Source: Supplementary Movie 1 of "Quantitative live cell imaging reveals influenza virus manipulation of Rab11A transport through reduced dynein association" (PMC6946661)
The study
The authors use a dual-view light-sheet microscope (diSPIM) to film tagged Rab11A, a small GTPase marking recycling endosomes, and influenza virus RNA-protein complexes in living A549 human lung epithelial cells, and measure their movement in 3D under cytoskeletal drugs or viral infection.

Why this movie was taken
It illustrates the image analysis on a sample dataset. The cells stably express GFP-Rab11A (white). The other colours are drawn by software: white rectangle, coverslip plane; salmon, selected cell volume; blue surface, nuclear volume; red spheres, identified spots; lines, tracks coloured by time (blue early, red late). Single panel, 3D rendering; the viewing angle differs between the first and last frames. Volumes were taken about every 0.7 s, with about 330 nm resolution; the printed clock reads 0 s in the first frame and 417.294 s in the last. Scale bar 5 µm. Whether this cell is infected or treated is not stated.

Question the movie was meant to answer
How can GFP-Rab11A spots in a single living cell be isolated, identified and followed in 3D over time?

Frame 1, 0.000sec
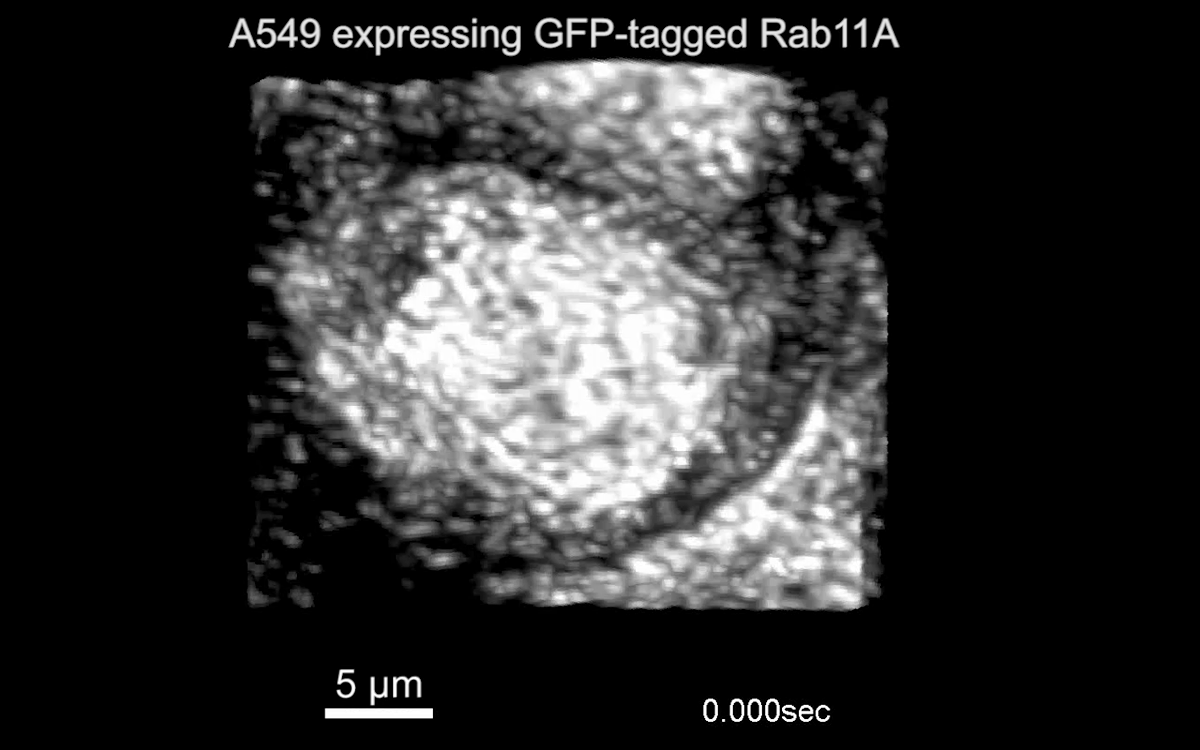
These A549 lung epithelial cells recycle membrane and receptors through endosomes marked by Rab11A. In its GTP-bound form, Rab11A sits on these membranes and recruits effectors. Work in other cells shows that its FIP effectors link the vesicles to myosin V on actin and to dynein on microtubules, with kinesins also contributing, so vesicles alternate between directed runs, short actin-based steps and confined jiggling as cargo returns to the plasma membrane. Influenza uses the same carriers to bring its newly made RNA-protein complexes from the nucleus toward the cell surface, which is why their motion is worth measuring. The experiment will separate one cell from its neighbours and follow its Rab11A spots in 3D.

At time zero, one cell fills the centre, with parts of at least two neighbours beside it, one ending in a sharp edge that probably marks its border. GFP-Rab11A is densest in a mottled central mass about 15 µm across and thins to separate puncta in the dimmer periphery. The mass probably combines crowded perinuclear endosomes with cytosolic GFP-Rab11A, seen in projection over or around the nucleus, whose boundary cannot be placed here. The puncta are plausible single endosomes or small clusters, but a still frame cannot show whether they are moving, or whether the cell is infected.

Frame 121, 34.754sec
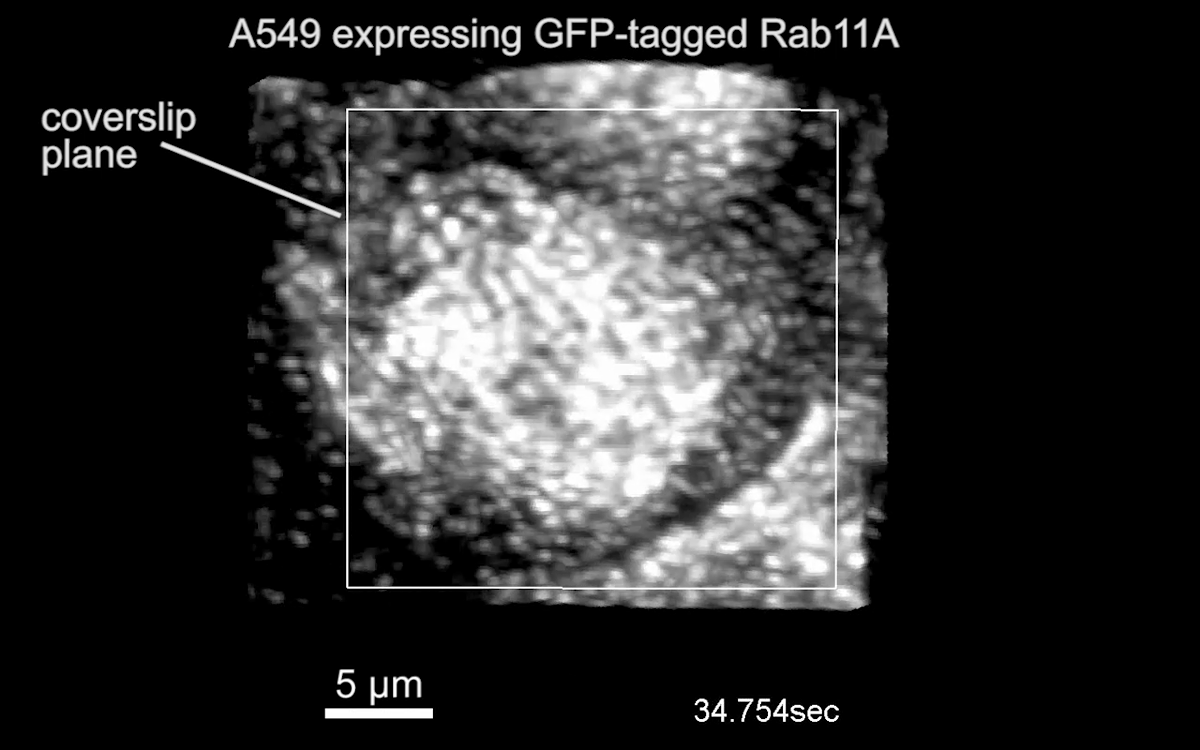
The Rab11A compartment is gradually renewing its fine pattern within a cell that otherwise barely changes. Across 35 s the neighbour's sharp border and the broad central mass stay in place. About half of the puncta in the mass can still be found within 0.3 µm after 6 s, beyond what crowding alone would give, and fewer than a third after 30 s. Whole-cell drift cannot explain such partial renewal, because it would carry all puncta together. It suggests a mixture: some endosomes leave or arrive within seconds while others stay nearly still for tens of seconds. In other cells, viral RNA complexes that use Rab11 endosomes move along microtubules at about 1 to 2 µm/s between pauses [PMC3120830], so a running carrier could cross several micrometres between these views. Noise and overlap in depth may add to the flicker, so no single run can be claimed.

The side of the mass away from the sharp-edged neighbour is slightly the brightest from about 5 s on, perhaps a pericentrosomal recycling compartment that persists while its vesicles move. The outlined coverslip plane now gives a reference for the attached, basal side, against which movement in depth can be judged.

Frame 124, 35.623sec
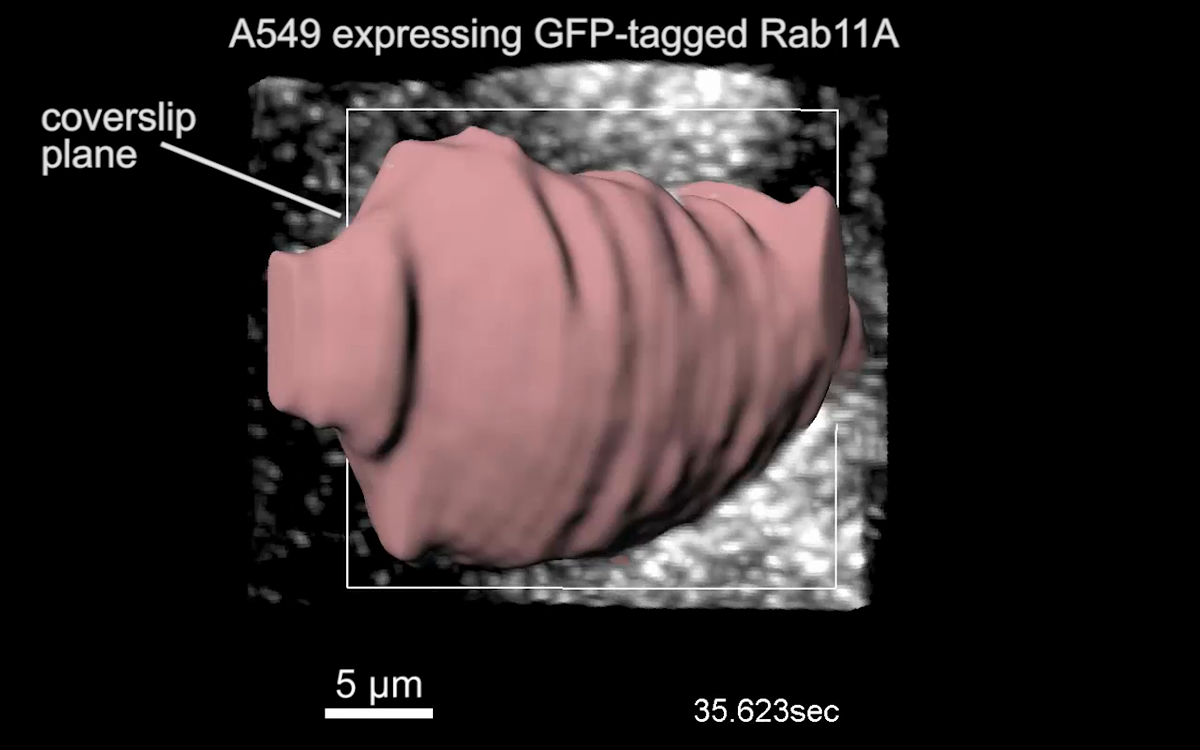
The cell itself has had less than a second to change, and what is new is an estimate of its limits. Recycling endosomes stay inside their own plasma membrane, so a Rab11A spot near a cell contact must be assigned to the right cell before its path means anything. The selected volume, about 28 by 20 µm in this view, takes in the bright central mass and much of the dim, sparsely dotted cytoplasm around it, where separate vesicles should be easiest to follow. It leaves out the bright neighbours and runs close to the sharp-edged one, consistent with that edge being a cell border.

With no membrane marker described, the boundary was probably drawn from the GFP-Rab11A signal, so thin, vesicle-poor edges could be missed. The parallel ridges probably come from outlining successive slices, not from membrane folds, and the blunt ends suggest the cell continues beyond the imaged block. The opaque surface hides the endosomes, so their motion cannot be judged here.

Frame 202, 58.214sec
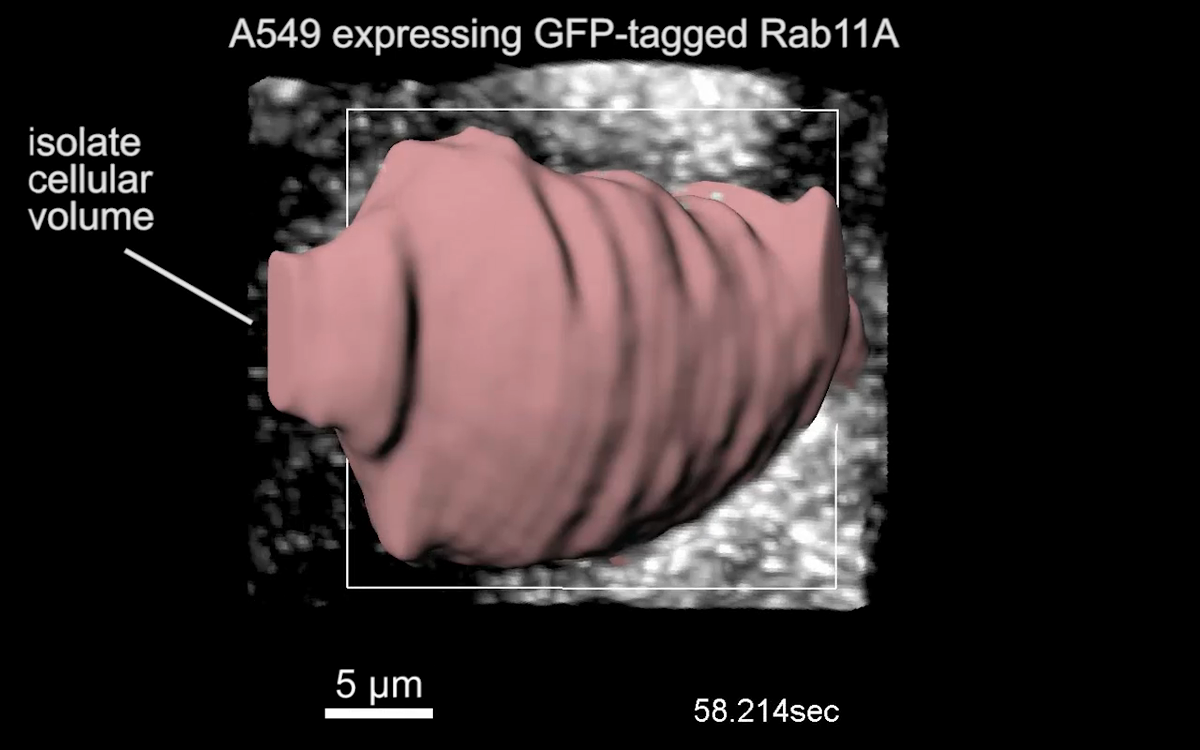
The selected cell's recycling traffic is still hidden, but the Rab11A membranes left outside it show partial renewal. Over 23 s the neighbours' bright regions and the sharp border hold their places. Of the dim puncta near the narrow end of the selected volume, about a third to a half can be found in the same place 3 to 4 s later, beyond chance. In the brighter sharp-edged neighbour about two-thirds remain after that time, and nearly half after 17 s. Resting and moving endosomes therefore seem to coexist in these cells too, although noise probably accounts for more of the flicker where the signal is weak.

The enclosing surface keeps every ridge and blunt end, so it is probably one fixed outline reused over time, and its stillness does not show that the cell is still. A fixed outline is reasonable here: A549 cells typically crawl at tenths of a micrometre per minute, so the border should shift little in this time, whereas a motor-driven endosome could cross several micrometres. Over the full seven minutes, slow edge movement could matter more, especially for vesicles beside a cell contact.

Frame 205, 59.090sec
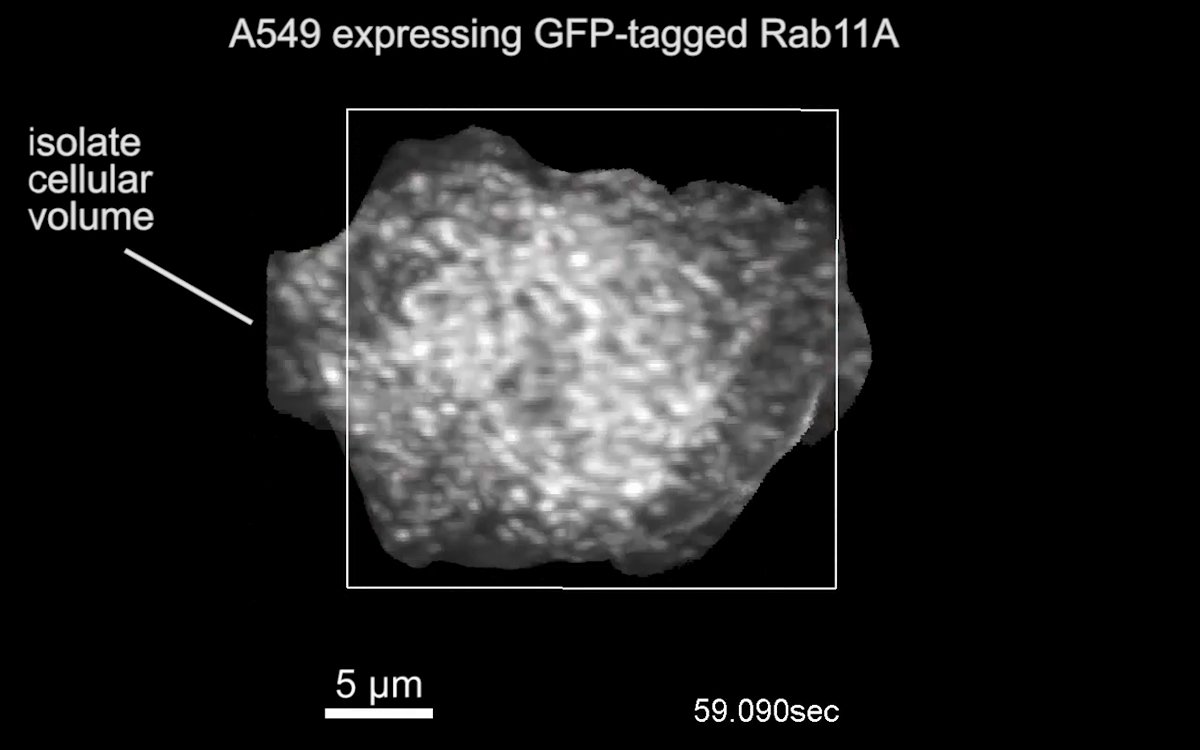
The selected cell's own Rab11A compartment can now be read without its neighbours. Less than a second has passed, so the new view comes from removing signal outside the surface, not from vesicles rearranging. Rab11A membranes crowd a central region about 15 µm across and spread as separate puncta toward nearly every edge, as expected if recycling carriers link the perinuclear cytoplasm with the cell surface. Part of the central brightness probably reflects greater cell thickness, because signal adds up through depth. The faint haze reaching the border may be cytosolic GFP-Rab11A or out-of-focus light, now shown with different contrast.

The mass is bright across much of its width, including toward the sharp-edged neighbour, which weakens my earlier suggestion of a one-sided pericentrosomal compartment. A thin bright line along that contact could be neighbour signal caught inside the cut, or Rab11A near the membrane, so spots there are the least securely assigned. No nuclear boundary is clear yet.

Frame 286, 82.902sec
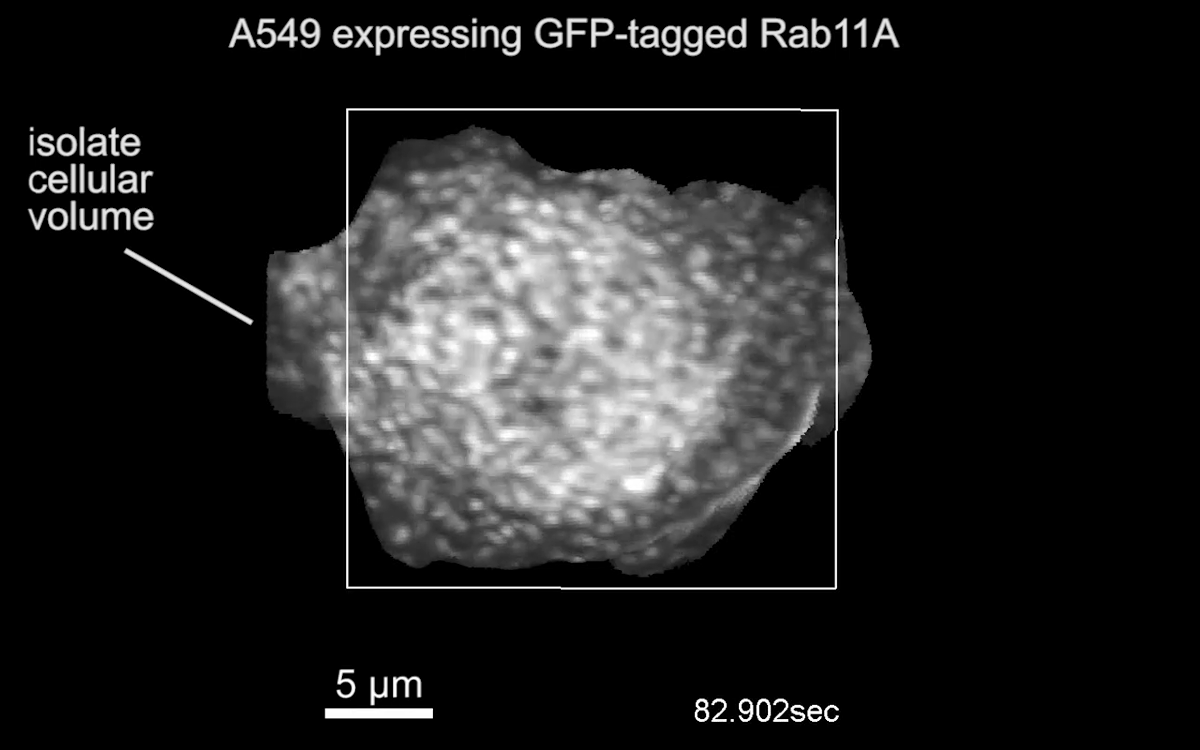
The cell's Rab11A carriers are in mixed states, some held nearly in place while others around them move on. A bright body at the edge of the central mass, near one end of the contact line, drifts by no more than about 0.3 µm in 24 s, and a hooked group on the opposite side of the mass keeps its shape for roughly 15 s before losing definition. The thin periphery is no more restless: about half of its puncta are still in place after 4 s, beyond chance, and nearly a third after 23 s. Noise alone would not preserve such features.

The persistent bodies may be larger or clustered endosomes, tethered, crowded or pulled by opposing motors. Another movie of this study is described as showing stalled Rab11A bodies into which smaller vesicles fuse and from which they split, so holding in place need not mean inactivity. The hook could be a tubule or several vesicles overlapping in depth. A small, changeable dim patch persists near the centre, but it is too small to outline a nucleus. The line along the neighbour also persists, favouring a cell edge over passing vesicles.

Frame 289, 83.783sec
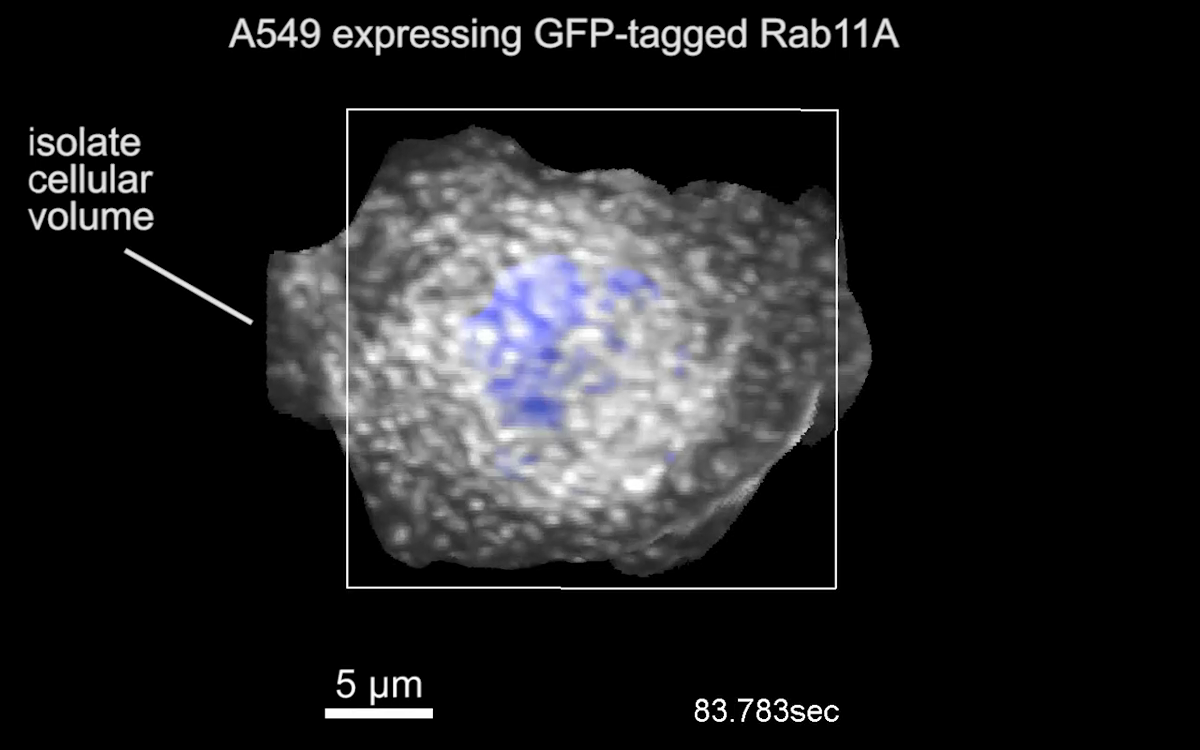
The nucleus of this cell probably lies within the central mass, with Rab11A endosomes packed around and over it. Recycling endosomes cannot enter the nucleus, so its volume forces carriers to travel around it, and signal that seems to cross it must lie above or below, apart from any diffuse GFP-Rab11A inside. The newly modelled nuclear surface shows only in patches, together spanning about 10 µm, probably where its vesicle cover is thin. The largest patch includes the small dim area I noted earlier, so although too small to outline the nucleus, that area was probably a thin spot over it. With no nuclear stain described, the surface was probably drawn from the void in GFP signal.

The nucleus did not appear in these 0.9 s; only its display did. The bright body at the mass edge, a curved group near the centre and several peripheral puncta keep their places, supporting real endosomes over noise and making frame-to-frame linking plausible.

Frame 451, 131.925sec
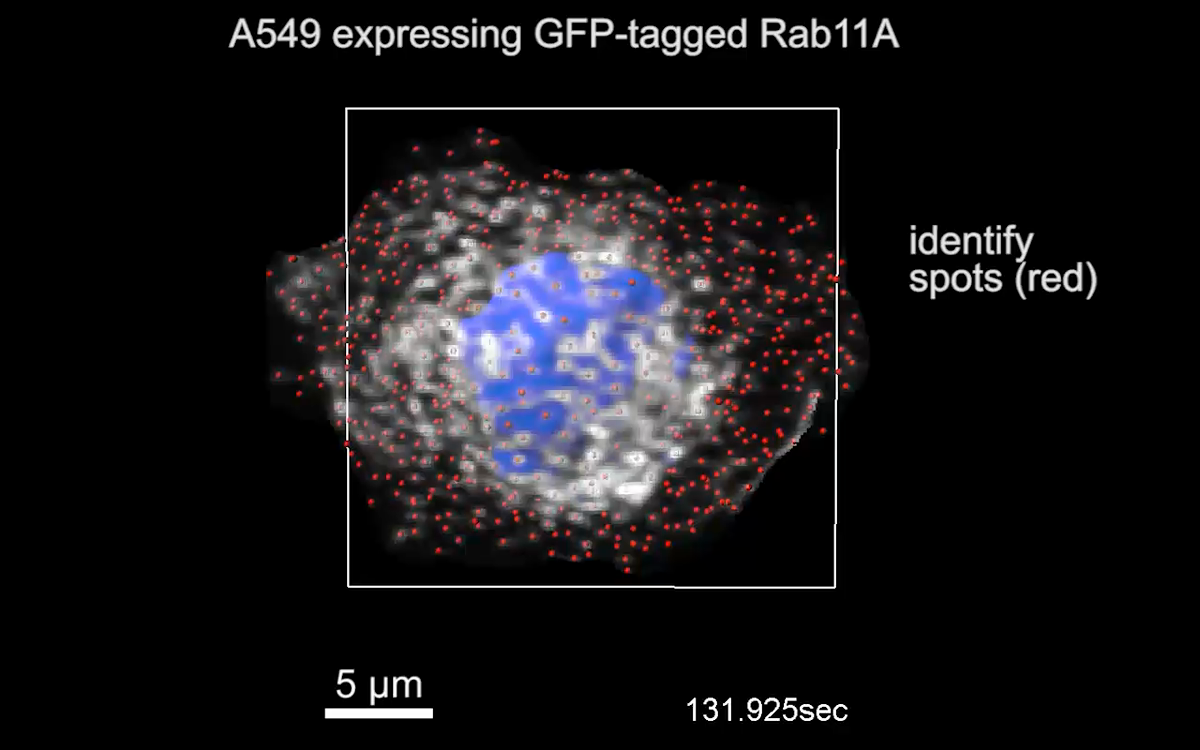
The cell's Rab11A population can now be read as several hundred separate candidate carriers, spread from the region over the nucleus to nearly every edge. That fits a recycling system that keeps vesicles throughout the cytoplasm. Each marker is a local GFP peak, and since recycling vesicles are often only 100 to 200 nm across, below the 330 nm resolution, one peak may be a single endosome or a tight cluster. Markers look denser in the periphery partly because bright signal veils those in the central mass.

The nuclear surface now shows as a nearly continuous body about 10 µm across, supporting its place within the mass. The nucleus was not exposed by vesicles leaving: the haze faded across the whole cell together, so display contrast changed. Spots over it are probably endosomes above it.

The bright body at the mass edge remains in place after another 48 s, favouring a tethered or clustered endosome, while most finer puncta around it have rearranged. Slight view tilts rule out reading small shifts as transport.

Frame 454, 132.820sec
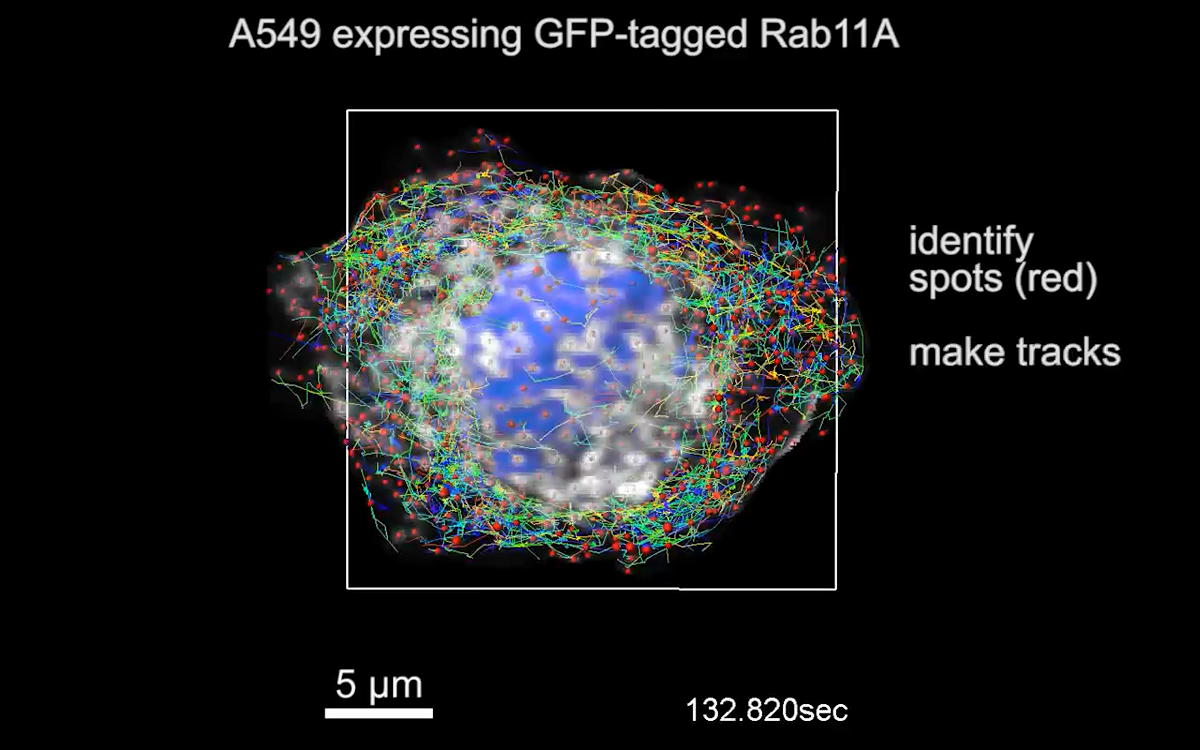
The cell's Rab11A carriers seem to travel mainly in the cytoplasm encircling the nucleus, where linked spots now form a dense ring of paths. The ring did not form in this 0.9 s: mid and late time colours are already present at 133 s of a 417 s recording, so the paths probably summarise much of the whole sequence.

Compact knots lie beside straighter stretches of about 2 to 3 µm, supporting the earlier idea of mixed confined and directed motion. Many stretches curve around the nucleus or follow the cell edge, as expected if microtubules or actin guide carriers around this obstacle, although the cell's shape alone could constrain them. Early and late colours intermingle, suggesting sustained traffic rather than one outward wave.

Few paths cross the nucleus, where the cytoplasm is probably thin, but bright signal and the nuclear surface may hide others. In 0.7 s a fast vesicle could travel about as far as its nearest neighbour, so some zigzags may be mislinked spots.

